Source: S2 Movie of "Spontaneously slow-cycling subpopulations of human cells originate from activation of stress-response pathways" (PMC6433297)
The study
The authors use live-cell time-lapse imaging and RNA sequencing in MCF10A cells, an immortalized, non-transformed human epithelial line, to study why some cells cycle more slowly than others, and they follow single cells with and without added stresses.

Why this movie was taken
It is the unstressed control for p21−/− (knockout of the CDK inhibitor p21) cells, to be compared with wild-type cells and with drug-treated cells. Cells received DMSO (vehicle) at the start. The single grey-scale panel shows the CDK2 activity sensor DHB-mVenus; activity is read as the ratio of cytoplasmic to nuclear signal (mostly nuclear = low, mostly cytoplasmic = high). The cells also carry a nuclear H2B-mTurquoise marker, which does not appear to be shown. Widefield, 10× objective, one frame per 12 min. The printed clock runs from 0.2 to 36 h (180 frames), although the caption says 50 h. No scale bar is given.

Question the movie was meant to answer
What happens to p21−/− cells over time, in division, sensor signal and survival, when no stress is added?

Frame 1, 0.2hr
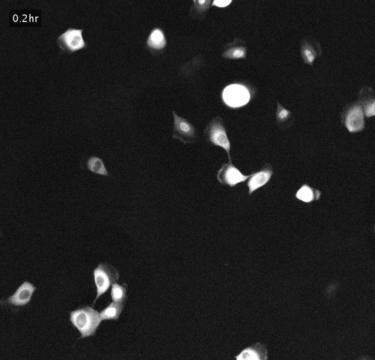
These MCF10A cells are cycling without p21, a brake that binds cyclin-CDK2 complexes and can hold a cell in a quiescent, low-CDK2 state after mitosis. The DHB-mVenus sensor reports that activity: it sits in the nucleus when unphosphorylated, and CDK2 phosphorylation drives its export as cells move from G1 through S and G2. In wild-type MCF10A, other work shows that newborn cells either rebuild CDK2 activity straight away or pause with it low, often because damage inherited from the mother cell induces p21. This vehicle-only movie asks how p21−/− cells divide, signal and survive with only their own internal stresses.

At the start, the population is sparse and unsynchronized. The isolated cell at left and the largest cell of the lower cluster have nuclei darker than their cytoplasm, so CDK2 is active. The spindle-shaped cell near the centre and several small cells at upper right keep the sensor in the nucleus, so CDK2 is low even without p21, as expected in early G1. Thin ruffled margins on several cells suggest active spreading or migration. The very bright, rounded cell may be entering mitosis, but its saturated signal hides the nucleus, so high sensor expression or poor attachment remain possible.

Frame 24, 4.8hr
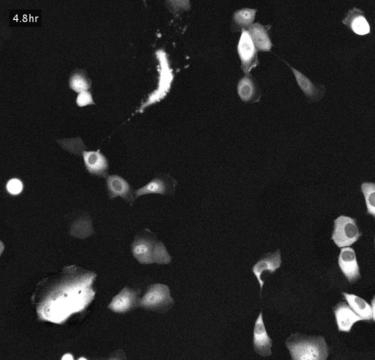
Several p21−/− cells move from high CDK2 activity into division. The isolated dim cell at left, which already had a dark nucleus, has split into two round daughters by 1 h. Two other rounded cells, one at the lower edge and one at left-centre, split by 2.4 and 3.4 h, and the first pair has sensor-filled nuclei by about 3 h. The spindle-shaped cell at upper left keeps a sensor-depleted nucleus until about 3.6 h, is rounded at 4 h and becomes a pair by 4.4 h, with the sensor at least partly back in the nucleus of one by 4.8 h. This fits dephosphorylation of DHB as CDK activity falls at mitotic exit. The round cell at the left edge is probably next, since it showed an excluded nucleus before rounding. Neighbours at right still hold high CDK2.

The saturated rounded cell did not visibly divide, so my mitotic reading is weakened. It stayed round until about 2.4 h, turned angular, then from 3.2 h blebbed violently and drew out into a curved rod shedding fragments. Probably it is dying, though failed mitosis or abnormal respreading remains possible. A very large, flat, vacuole-bearing cell entered from below; it may be polyploid, but saturation hides its CDK2 state.

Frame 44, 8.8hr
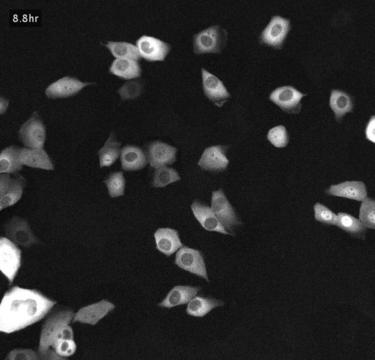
The p21−/− cells are running through the cycle: CDK2-high cells divide, and newborn cells rebuild CDK2 activity within hours. One cell in the left-hand cluster shows the sequence. Its nucleus excludes the sensor at 4.8 h, it rounds by 6 h and is two daughters by 6.6 h, and the sensor is nuclear in both by 7.4 h. Two further divisions occur among the CDK2-high cells at right, at about 6.6 and 8 h. The upper-left sisters crawl apart while nuclear sensor persists to about 7 h, then even out. A lower sibling pair, born about 2.4 h beside the giant cell, goes from even signal to clear exclusion together by 8.8 h, so rebuilding takes them about six hours. Their synchrony is expected if sisters inherit a similar state and lack p21 to hold them back. Some of the extra cells migrated in.

The giant cell's sensor now leaves a lobed or double nucleus, so it has active CDK2 despite an abnormal genome, probably from an earlier failed division. The blebbing cell abruptly loses its signal between 4.8 and 5.2 h, leaving a faint round ghost that fades by about 6 h. Membrane rupture and loss of soluble sensor would explain this, so it very probably died, though lifting out of focus may add to the fading.

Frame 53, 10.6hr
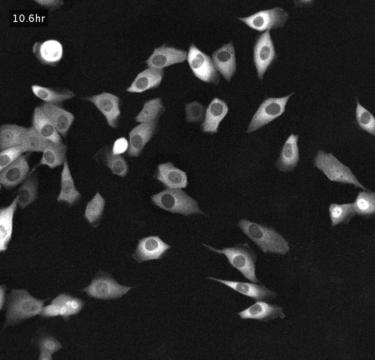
Newborn p21−/− cells are leaving the low-CDK2 state at different speeds. The small rounded cell at right goes from nuclear sensor at 8.8 h to an even signal by about 9.8 h, then clear exclusion by 10.6 h. The upper pair and an evenly labelled central cell also move to exclusion. Two small cells in the left-centre cluster, probably the sisters born at 6.8 h, have only reached an even signal, and two at the right edge keep bright nuclei throughout. Losing p21 therefore does not abolish a low-CDK2 interval; p27 or limiting cyclin E may set its length.

Division continues. At lower left, two touching cells, both with sensor-depleted nuclei at 9 h, enter mitosis one after the other. One is round by 9.2 h, while the other still shows a nucleus at 9.6 h and rounds by 9.8 h. Their progeny respread as one tight group, with at least three sensor-filled nuclei by 10.6 h. A CDK2-high cell in the left-centre cluster has just condensed into a bright ball, probably entering mitosis.

The giant cell moves largely out of view, so its fate is unknown. A very bright, lobed-nucleus cell enters from above and rounds with blebs while its nucleus still excludes the sensor; abnormal mitosis or early death are both possible.

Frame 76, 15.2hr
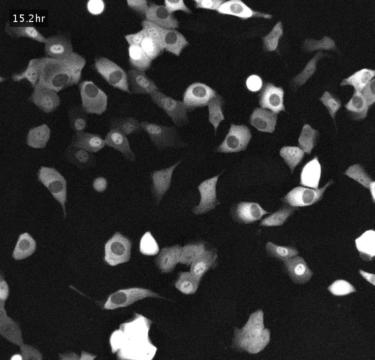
A wave of mitoses turns CDK2-high p21−/− cells into low-CDK2 daughters. The bright ball at left-centre was indeed mitotic: it is two bodies by 11.4 h, its daughters hold nuclear sensor at 12.2 h, and they are near even by about 14.4 h. Two neighbouring cells at lower right, both CDK2-high, are rounded by 12.2 h, and by 13 h four small cells with nuclear sensor lie there. Their matched timing suggests they are sisters. Several other divisions add to the population, along with migrants.

By 15.2 h many newborns are nuclear or even, while older cells keep exclusion, so the pause is brief in most. At lower left, four clustered nuclei stay bright until at least 14.4 h. They are probably the four daughters of the two neighbours that divided in turn, and they are slow to rebuild CDK2.

The saturated lobed-nucleus cell loses its nuclear outline by 13.4 h and becomes two bodies by 14.2 h. A CDK2-high neighbour above it rounds just as it splits and divides by 14.6 h, so the clump of bodies there comes from two separate mitoses. By 15.2 h the abnormal cell's two progeny each hold one very bright nucleus. Its earlier rounding and blebbing were thus not death, and a lobed nucleus did not prevent a two-way division.

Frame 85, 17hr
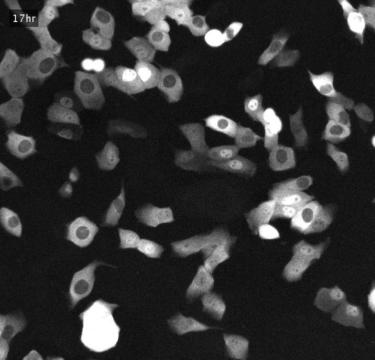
The p21−/− population is in another burst of division, and at least six cells split within 1.8 h. One central-right cell still excludes the sensor at 15.2 h, condenses by 15.4 h and is two bodies by 15.8 h. Its daughters respread with even signal at 16.2 h, and their nuclei brighten by 16.6 h. The sensor thus re-enters over tens of minutes, probably as falling CDK activity and phosphatases leave it dephosphorylated and new nuclei import it. An upper-left cell goes from exclusion to two bodies between 16.2 and 17 h.

Release from low CDK2 continues alongside. Nuclear signal in a lower-right pair and in part of the lower-centre cluster fades toward even, while two very bright nuclei in the upper cluster remain CDK2-low.

No cell clearly dies, but dim daughters born at left around 15.4 h stay small and compact, suggesting slow respreading or damage. The saturated giant mass at lower left compacts without dividing; it could be one polyploid cell or several overlapping ones.

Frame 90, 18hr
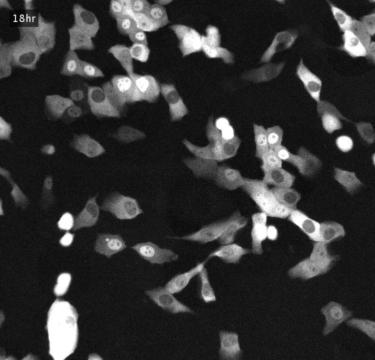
The p21−/− cells keep dividing quickly. Two neighbours at lower left, both with sensor-depleted nuclei at 17.2 h, round up together by 17.4 h and split at 17.8 and 18 h, so rounding to separation takes about half an hour. Their matched timing suggests sisters. A bright central cell divides on the same schedule, and a CDK2-high cell at right has just rounded.

Recent daughters again enter a low-CDK2 state: the pair between the lower-left and lower-centre cells goes from even signal to bright nuclei by 17.2–17.4 h, as do the upper-left twins by 18 h. One of the former has a small bright spot beside its nucleus from 17.4 h onward, possibly a micronucleus from a mis-segregated chromosome, though a sensor aggregate would look similar. A lower-centre cell moves from even signal to exclusion, rebuilding CDK2.

The dim daughters at left take different paths: one begins to spread thinly, while the other draws into a small ball by about 17.8 h, so it is either very slow to re-attach or dying. The giant mass elongates without dividing. No cell clearly dies.

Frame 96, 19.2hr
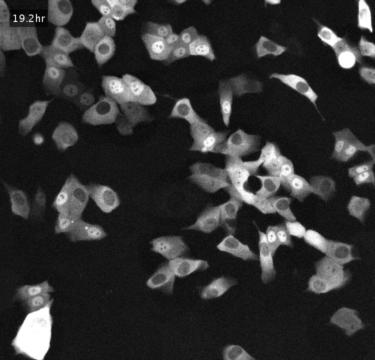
The p21−/− cells keep converting CDK2-high mothers into CDK2-low daughters. In the right-hand cluster, a bright cell still excludes the sensor at 18.4 h, condenses by 18.6 h and is two bodies by 19 h. The cell I saw round up at right splits by 18.4 h, and its daughters respread and show nuclear sensor by about 19 h. The lower-left daughters follow the same course. A rounded upper-right cell remains undivided from 18.6 h, so its mitosis may be slower.

Exit from the low-CDK2 state can differ between likely sisters: the partner of the spotted cell fades from nuclear to nearly even, while the spotted cell stays nuclear. Damage could explain that lag, but its cause is not shown. The spot persists, and a similar one appears in a neighbouring newborn. Several lower-centre cells reach clear exclusion.

The bright upper-centre group resolves into about six sensor-filled nuclei of unequal size, some possibly sharing a cell. The giant mass respreads without dividing. No death is evident.

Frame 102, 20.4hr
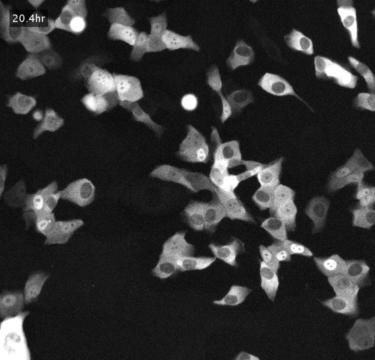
The p21−/− cells keep cycling from mitosis through a short CDK2-low pause and back, but mitosis varies in length. A cell beneath the bright upper-left pair still excludes the sensor at 19.6 h, is round at 20 h, splits by 20.2 h and is respreading at 20.4 h. The upper-right cell, round since 18.6 h, separates only at 19.8 h; prolonged spindle checkpoint activity could explain that delay, but chromosomes are not shown. Two more CDK2-high cells, at upper left and upper centre, have rounded and not yet split.

The right-cluster daughters born at 19 h go from even signal to strongly nuclear by about 19.8 h. Two neighbours, nuclear at 19.2 h, fade to even by 20 h, and the upper-centre group fades too, so many cells are rebuilding CDK2 activity.

One spot-bearing cell in the left cluster also becomes nearly even, weakening any link between spot and CDK2 lag. The giant mass flattens, revealing a lobed, sensor-depleted region that suggests active CDK2 in an abnormal nucleus. No death is evident.

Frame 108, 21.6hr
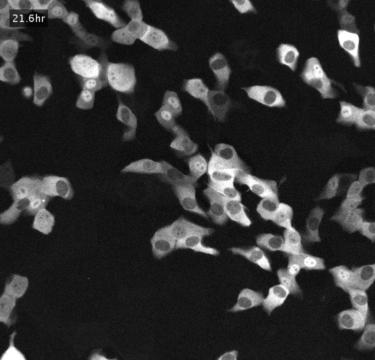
The p21−/− cells complete the mitoses already under way, and all three sets of recent daughters pass into low CDK2 activity on a similar schedule. The round upper-left and upper-centre cells both split by 20.6 h and respread by about 21–21.2 h. The upper-centre daughters go from even signal at 21.2 h to nuclear sensor by 21.4 h, and the upper-left progeny look similar. The daughters born at 20.2 h beneath the bright pair show nuclear sensor by about 20.8–21 h. No new mitotic rounding is obvious at 21.6 h, so this burst is pausing, probably because many cells are now in G1 or S phase.

Older newborns are rebuilding CDK2 at different rates. Several lower-centre cells go from even signal to clear exclusion, and a lower-right nucleus fades. Of three CDK2-low neighbours in the lower-centre chain, one nears even signal while two stay strongly nuclear, so a longer pause is possible without p21.

The spot-bearing cell keeps its spot. The giant mass narrows as it leaves the field, and no death is evident.

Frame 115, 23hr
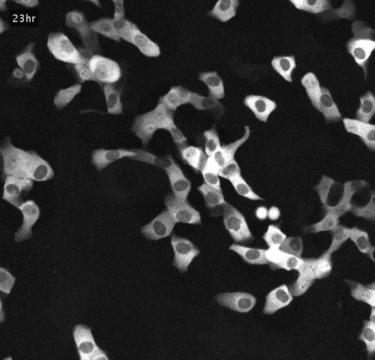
The p21−/− population is now mostly in its rebuilding phase: CDK2 activity is rising in many cells born in the last burst, and only one division is clear. In the lower-centre chain, one of the two strongly nuclear cells fades toward even by about 22.6 h, while its brighter neighbour holds nuclear sensor to 22.8 h and only begins to fade at 23 h. Their pause was thus longer than their neighbours' but apparently temporary, as expected if another brake, perhaps p27, delays CDK2 without locking it off. A central pair beside the main cluster also goes from nuclear to nearly even, and the bright upper-left pair reaches exclusion.

The dividing cell, at the cluster's right edge, still excludes the sensor at 22.2 h, has rounded by 22.4 h and is two bodies at 23 h. Cells at far right pull apart around widening gaps while staying connected, which suggests migration rather than loss. The spot-bearing cell's spot is no longer distinct.

The dim daughter that had stayed a small ball since about 17.8 h settles against a neighbour at 22 h and by 22.6 h probably flattens, with a nuclear-looking sensor ring and a thin skirt of cytoplasm. It may therefore only have been very slow to re-attach, although uptake by the neighbour could look similar. No death is evident.

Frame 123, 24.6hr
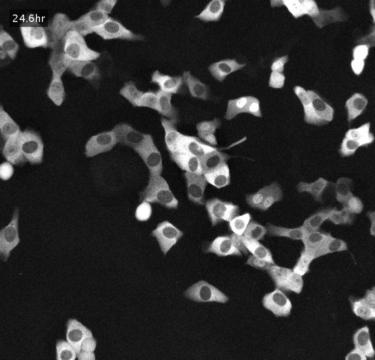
The pause in mitosis ends: CDK2-high p21−/− cells divide in a new burst. The cell just right of the main cluster excludes the sensor at 23 h, rounds at 23.2 h and is two bodies by 23.8 h. Its progeny have two brightly sensor-filled nuclei by 24.4 h, so falling CDK activity resets the sensor within about 40 minutes of separation. From 24 h, however, both nuclei lie in one outline with no visible boundary. A cell at the cluster's upper edge follows closely, and cells at upper right, far right and lower left also split. Two more, at the left edge and in the lower-centre chain, have just rounded.

The two bodies that separated at 23 h rejoin by 23.2 h and respread by 23.6 h as one broad cell with two sensor-filled nuclei, which it keeps to 24.6 h. Its furrow probably regressed, making a binucleate cell, though closely pressed sisters could look the same without a membrane label. In other cells, failed cytokinesis induces p21 through the PIDDosome and arrests the cycle (PMC5287111), a response these cells should lack.

A cluster cell's thin process reaches the mitotic neighbour, stretches until 24 h, then detaches and shortens, probably under actomyosin tension. No death is evident.

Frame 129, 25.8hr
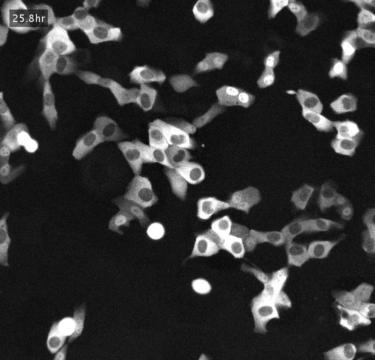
The burst of division deepens, and one isolated p21−/− cell shows mitotic entry clearly. It still excludes the sensor at 25.4 h, loses its nuclear outline while spread at 25.6 h, and is a ball by 25.8 h. The sensor probably floods the nuclear space as the envelope breaks down, so this even signal marks mitosis, not falling CDK2 activity. Dim cells at upper centre and beneath the main cluster have just reached that stage; others have rounded at lower centre and lower left.

An upper-centre cell loses its nuclear outline at 24.8 h, rounds at 25 h and splits by 25.2 h. The lower-centre-chain ball, already round at 24.6 h, splits at the same time, and both sets of daughters show nuclear sensor by 25.8 h, again within about 40 minutes. A left-cluster cell has also divided.

The two probable binucleate cells remain CDK2-low but not equally. The nuclei formed at 23.8 h stay brightly filled two hours later, while those in the broad cell formed at 23 h are already dimming toward its cytoplasm. Neither cell shows a boundary between its nuclei. No death is evident.

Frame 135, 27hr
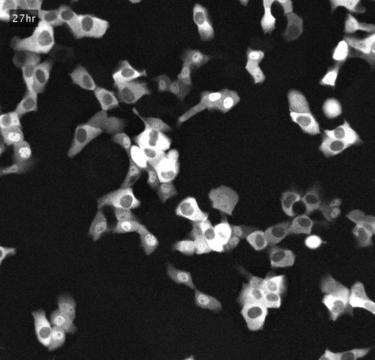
The division burst peaks here: at least eight p21−/− mothers divide in 1.2 h, and their daughters drop into low CDK2 activity. The two dim cells that had lost their nuclear outlines round at 26 h, split at about 26.2 h and have sensor-filled nuclei by 27 h, which supports reading that even signal as envelope breakdown. The isolated ball and the one at lower centre also split by 26.2 h; their daughters respread by 26.4 h and regain nuclear sensor by about 26.6–26.8 h.

More CDK2-high cells follow. One at the main cluster's left edge and one in the lower-centre chain become two bodies by 26.4 and 26.6 h. Two cells at right have just rounded, and a neighbour has lost its nuclear outline, so the burst continues.

The broad, flat cell formed by the 23 h division fades from two sensor-filled nuclei to an even signal without rounding, so its CDK2 activity is rising from low to intermediate about four hours after mitosis. The other probable binucleate cell, formed at 23.8 h, remains CDK2-low beyond three hours, possibly restrained by p27. No death is evident.

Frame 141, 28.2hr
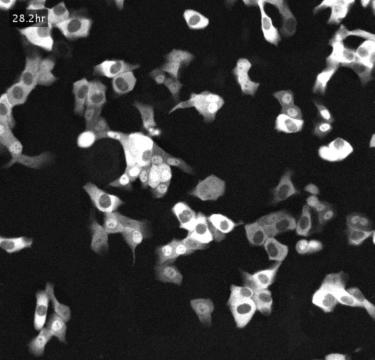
The burst of division continues, and p21−/− cells are at every stage of the mitotic passage. The outline-lost cell at right splits by about 27.4 h; its daughters and those of the upper rounded cell, born at 27.2 h, have sensor-filled nuclei by 28.2 h. The lower ball splits at 27.4 h, but its daughters stay rounded. In the main cluster, three saturated CDK2-high cells round by 27.4 h, and at least two split by 27.8 h. The spread cell left of it loses its nuclear outline by 27.8 h and is a ball at 28.2 h.

The uppermost cluster ball extends a small bright lobe at 27.8 h, and bright fragments lie there from 28 h. A dying daughter or shed blebs are possible; most of the bright mass respreads, so whole-cell death is not shown.

The probable binucleate cell formed at 23.8 h still has two sensor-filled nuclei past four hours, so even without p21 some pauses are long. The broad, flat one formed at 23 h still has not rounded, and one nucleus is just becoming darker than its cytoplasm. The two therefore rebuild CDK2 at different speeds despite a similar abnormal exit from mitosis.

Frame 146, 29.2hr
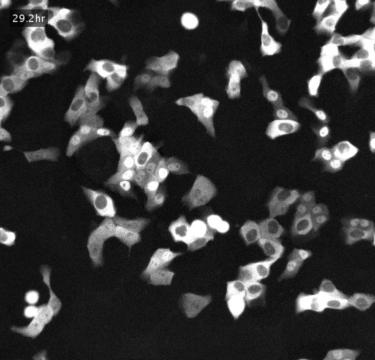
CDK2-high p21−/− cells keep feeding the mitotic burst. In the lower-centre group, one cell still excludes the sensor at 28.2 h, is a ball by 28.6 h and is two bodies at 29 h, just as its CDK2-high neighbour rounds. The lower-left cell divides by 29.2 h, and an isolated cell at upper centre is a ball by 29 h. A cell beneath the lower-centre group loses its nuclear outline at 28.4 h but remains elongated and undivided at 29.2 h, so its mitosis may be slower, perhaps confined by neighbours.

The ball left of the main cluster splits by 28.4 h and respreads by 28.6 h. The daughters at lower right that stayed round also respread, so they were only delayed. New daughters at far right have sensor-filled nuclei by 29.2 h.

Two CDK2-low groups at lower centre and lower left fade toward even, rebuilding CDK2. The bright fragments by the cluster disappear by about 28.8 h, leaving death unproven.

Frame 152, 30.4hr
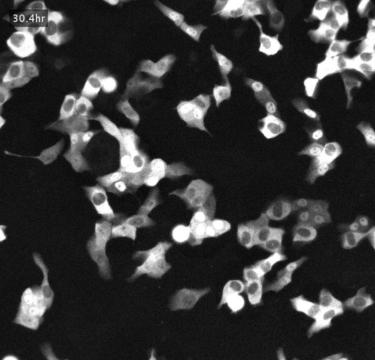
The burst continues as p21−/− mothers divide and their daughters respread into low CDK2 activity. The isolated upper-centre ball splits at 29.4 h, its daughters stretch apart by 29.8 h, and both have sensor-filled nuclei by 30.4 h. The lower-left daughters also flatten with nuclear sensor.

Mitosis is slower in one lower-centre cell. It still excludes the sensor at 29.2 h, rounds at 29.4 h and remains a ball an hour later while its neighbours have respread. The cell beneath the lower-centre group, whose nuclear outline vanished at 28.4 h, is slower still: it draws into a bright lobe by about 30 h and has not divided at 30.4 h. An unsatisfied spindle checkpoint could hold both, but chromosomes are not visible. An upper-left cell loses its nuclear outline around 30 h and is a ball by 30.2 h.

The broad cell formed by the 23 h division now shows clearer nuclear exclusion as its CDK2 activity rises. The probable binucleate cell formed at 23.8 h stays sensor-filled to 29.8 h and only starts to fade by 30.4 h. Several dim cells at right keep nuclear sensor, so long pauses persist without p21. No death is evident.

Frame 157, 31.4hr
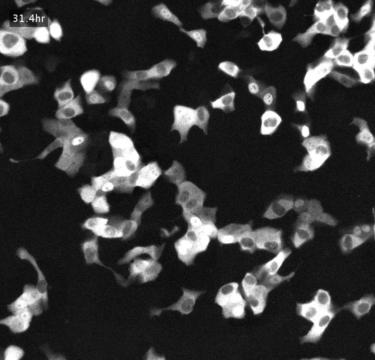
The p21−/− cells keep dividing. An isolated cell below the main cluster still excludes the sensor at 30.4 h, loses its nuclear outline by 30.6 h, splits by 31.2 h and is respreading with even signal at 31.4 h, a mitosis of well under an hour. A top-left cell rounds by 31 h and is two bodies by 31.4 h. The upper-left ball splits by 30.8 h into dim daughters with nuclear sensor, while their CDK2-high neighbour has just lost its nuclear outline, probably entering mitosis.

Two slow mitoses end. The lower-centre ball, round since 29.4 h, flattens by 31.2 h. The cell beneath, without a nuclear outline since 28.4 h, flattens only around 31.2–31.4 h, nearly three hours later, and shows one clear sensor-filled nucleus. Overlap hides whether either separated two daughters or slipped out of mitosis. Dim fragments appear beside the former ball from 30.8 h; shed blebs or a dying cell's remains could explain them.

The broad cell born at 23 h now clearly excludes the sensor from two nuclei in one outline, so a probably binucleate cell has rebuilt CDK2 activity. The one born at 23.8 h nears even signal after about seven hours. Some dim right-hand cells fade toward even, while brighter small neighbours stay CDK2-low.

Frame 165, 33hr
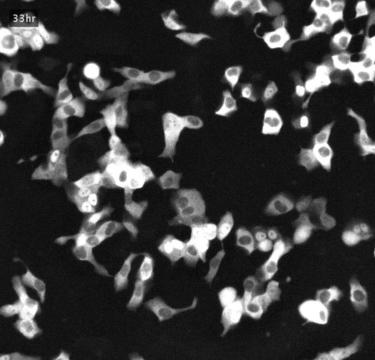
Mitosis in these p21−/− cells now ranges from quick to stalled. The upper-left cell that had lost its nuclear outline is a ball by 31.6 h and still undivided at 33 h. That is much longer than the usual half hour or so, so the spindle checkpoint may be holding it, though chromosomes are not shown. In contrast, the daughters born below the main cluster by 31.2 h already have sensor-filled nuclei by about 32–32.2 h. At that cluster's right edge, two bright cells side by side fade from sensor-filled nuclei toward exclusion, rebuilding CDK2.

The slow lower-centre cell that flattened by 31.2 h now shows two sensor-filled nuclei, favouring chromosome separation over slippage, though it could be binucleate. CDK2-high cells at lower right lose their nuclear outlines or round by 33 h, so more divisions are probably coming.

The broad cell from the 23 h division keeps two sensor-depleted nuclei in one outline, with cytoplasmic signal about 1.4 times nuclear, which strengthens the case for a CDK2-active binucleate cell. A bright right-hand cell with strong exclusion also has a two-lobed nucleus. At left, a retracted process leaves fragments behind, showing that debris need not mean death.

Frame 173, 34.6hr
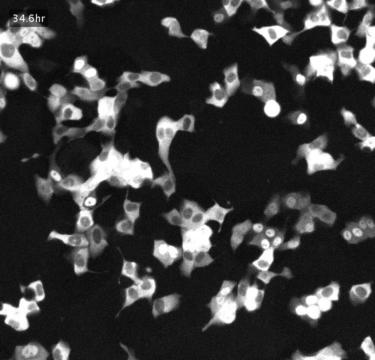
The stalled upper-left mitosis resolves: the ball, round since 31.6 h, splits by 33.6 h, and both daughters have sensor-rich nuclei by 34.6 h. About two hours in mitosis was therefore a delay, not a permanent arrest, consistent with a spindle checkpoint that is eventually satisfied.

Other p21−/− cells divide quickly. A dim lower-right cell excludes the sensor at 33 h, loses its nuclear outline by 33.2 h and is two bodies by 33.6 h. Its neighbour and a brighter cell at right still show exclusion at 33.2 h, are round by 33.6 h and split by 34 h. The right-hand cell with a two-lobed nucleus shows two clearly separate dark nuclear regions by 33.6 h, is a ball at 33.8 h and has not split at 34.6 h. A nucleus of this kind suggests an earlier failed division, and extra chromosomes or centrosomes could slow its spindle. Earlier balls at right leave small groups of CDK2-low daughters.

The pear-shaped central cell, the probable binucleate product of the 23.8 h mitosis, goes from nearly even signal to two sensor-depleted nuclei. It thus rebuilds CDK2 activity after a low phase of seven hours or more. Nuclear duplication without cytokinesis evidently need not block that rise without p21. No death is evident.

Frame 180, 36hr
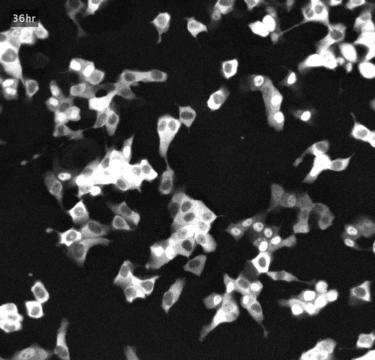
The p21−/− cells are still proliferating when the movie ends. The right-hand ball, round since 33.8 h, is two bodies by 35.4 h, and each holds a sensor-filled nucleus at 36 h. A cell with a two-lobed or double nucleus thus completes a slow two-way division rather than arresting. An upper-right cell is faster: it still excludes the sensor at 34.8 h, is a ball by 35.2 h and splits by 35.6 h. A left-cluster cell rounds at 35 h and divides by 35.4 h, and its daughters look CDK2-low by 36 h.

The saturated lower-centre group spreads into separate cells with even or sensor-depleted nuclei, so many are rebuilding CDK2, while the bright pair beside it and several small right-hand cells stay CDK2-low. One of these, born at 27.2 h, still has a strongly filled nucleus almost nine hours later. Bright blebs or fragments at upper right leave one late death possible.

Without added stress, then, most p21−/− cells here divide, pause briefly and re-enter the cycle. In RPE1 cells, p21 loss likewise leaves typical G1 length unchanged but nearly abolishes arrest after mitosis (PMC5364389). The long pauses seen here therefore point to other brakes, such as p27 or crowding, and clear death is rare.

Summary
These p21−/− MCF10A cells run a repeating cycle in which CDK2 activity keeps DHB-mVenus out of the nucleus until mitosis. Falling CDK activity and phosphatases then probably return it to the daughters' nuclei, and rebuilding CDK2 drives it out again. About 20 cells, many already CDK2-high, are in view at 0.2 h. Divisions appear by 1 h, and newborns rebuild CDK2 within hours by 8.8–10.6 h. Divisions cluster around 12–20.4 h and become scarce at 21.6–23 h, when most nuclei exclude the sensor. They rise again from about 24 h and continue to 36 h. Mitosis usually takes about half an hour to an hour, and daughters show nuclear sensor within about 40 minutes of separating. Low-CDK2 pauses vary: a pair born at 2.4 h shows clear exclusion by 8.8 h, but a right-hand daughter born at 27.2 h is still CDK2-low at 36 h. Two divisions, at 23 and 23.8 h, probably fail at cytokinesis, and both binucleate products later rebuild CDK2. Cells cover about 6% of the field at the start and 28% at 36 h, mainly through division, though migrants contribute. Clear death is rare.

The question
Partly answered. Without added stress, p21−/− cells keep dividing to the end, and most drop briefly to low CDK2 activity, then rebuild it. The sparse field at 0.2 h, the CDK2-high population at 23 h, the mixed rounded, CDK2-low and CDK2-high cells at 29.2 h, and the crowded field at 36 h show this. Survival is good: one abnormal cell blebs from 3.2 h and loses its contents by about 5 h, and later fragments are ambiguous. The one wild-type control field is sparser until about 24 h but reaches a similar coverage, about 30%, by 36 h. Single fields with different seeding cannot show whether p21 loss shortens the pause or changes survival; replicate tracking and the drug-treated movies are needed. Saturation, overlap, migration and the clock's end at 36 h, not 50 h, limit exact counts and fates.

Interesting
1. Long CDK2-low pauses persist without p21, most clearly in a right-hand daughter that stays low for almost nine hours. In RPE1 cells, p21 knockout nearly abolishes arrest after mitosis (PMC5364389), so another brake may act here, such as p27, low cyclin levels or crowding. The pause is clear; the cause is a guess. Lineage tracking, p27 knockdown and plating at different densities would test it.

2. Probable binucleate cells re-enter the cycle. The two that arise at 23 and 23.8 h go from filled nuclei to exclusion by about 29–31 and 34 h, and a cell with a two-lobed or double nucleus divides by 35.4 h. In the wild-type control, one giant lobed-nucleus cell instead stays CDK2-low from about 16 to 36 h. Failed cytokinesis can induce p21 through the PIDDosome (PMC5287111), although other work found no such checkpoint (PMC554097). Confidence is moderate: these are few cells, and pressed sisters can mimic binucleation. H2B images, membrane labelling, EdU and induced cytokinesis failure in both genotypes would test it.

3. Some mitoses last about one and a half to three hours (28.4–31.4 h, 31.6–33.6 h and 33.8–35.4 h), possibly through spindle checkpoint delay. In RPE1 cells, mitoses of 60–150 minutes lengthen the next G1 through p21, and longer ones arrest it (PMC12550545). These cells should lack that memory. The delays are clear; their cause, and the daughters' fate after 36 h, are not. H2B imaging with checkpoint inhibition, and longer tracking in both genotypes, would test it.

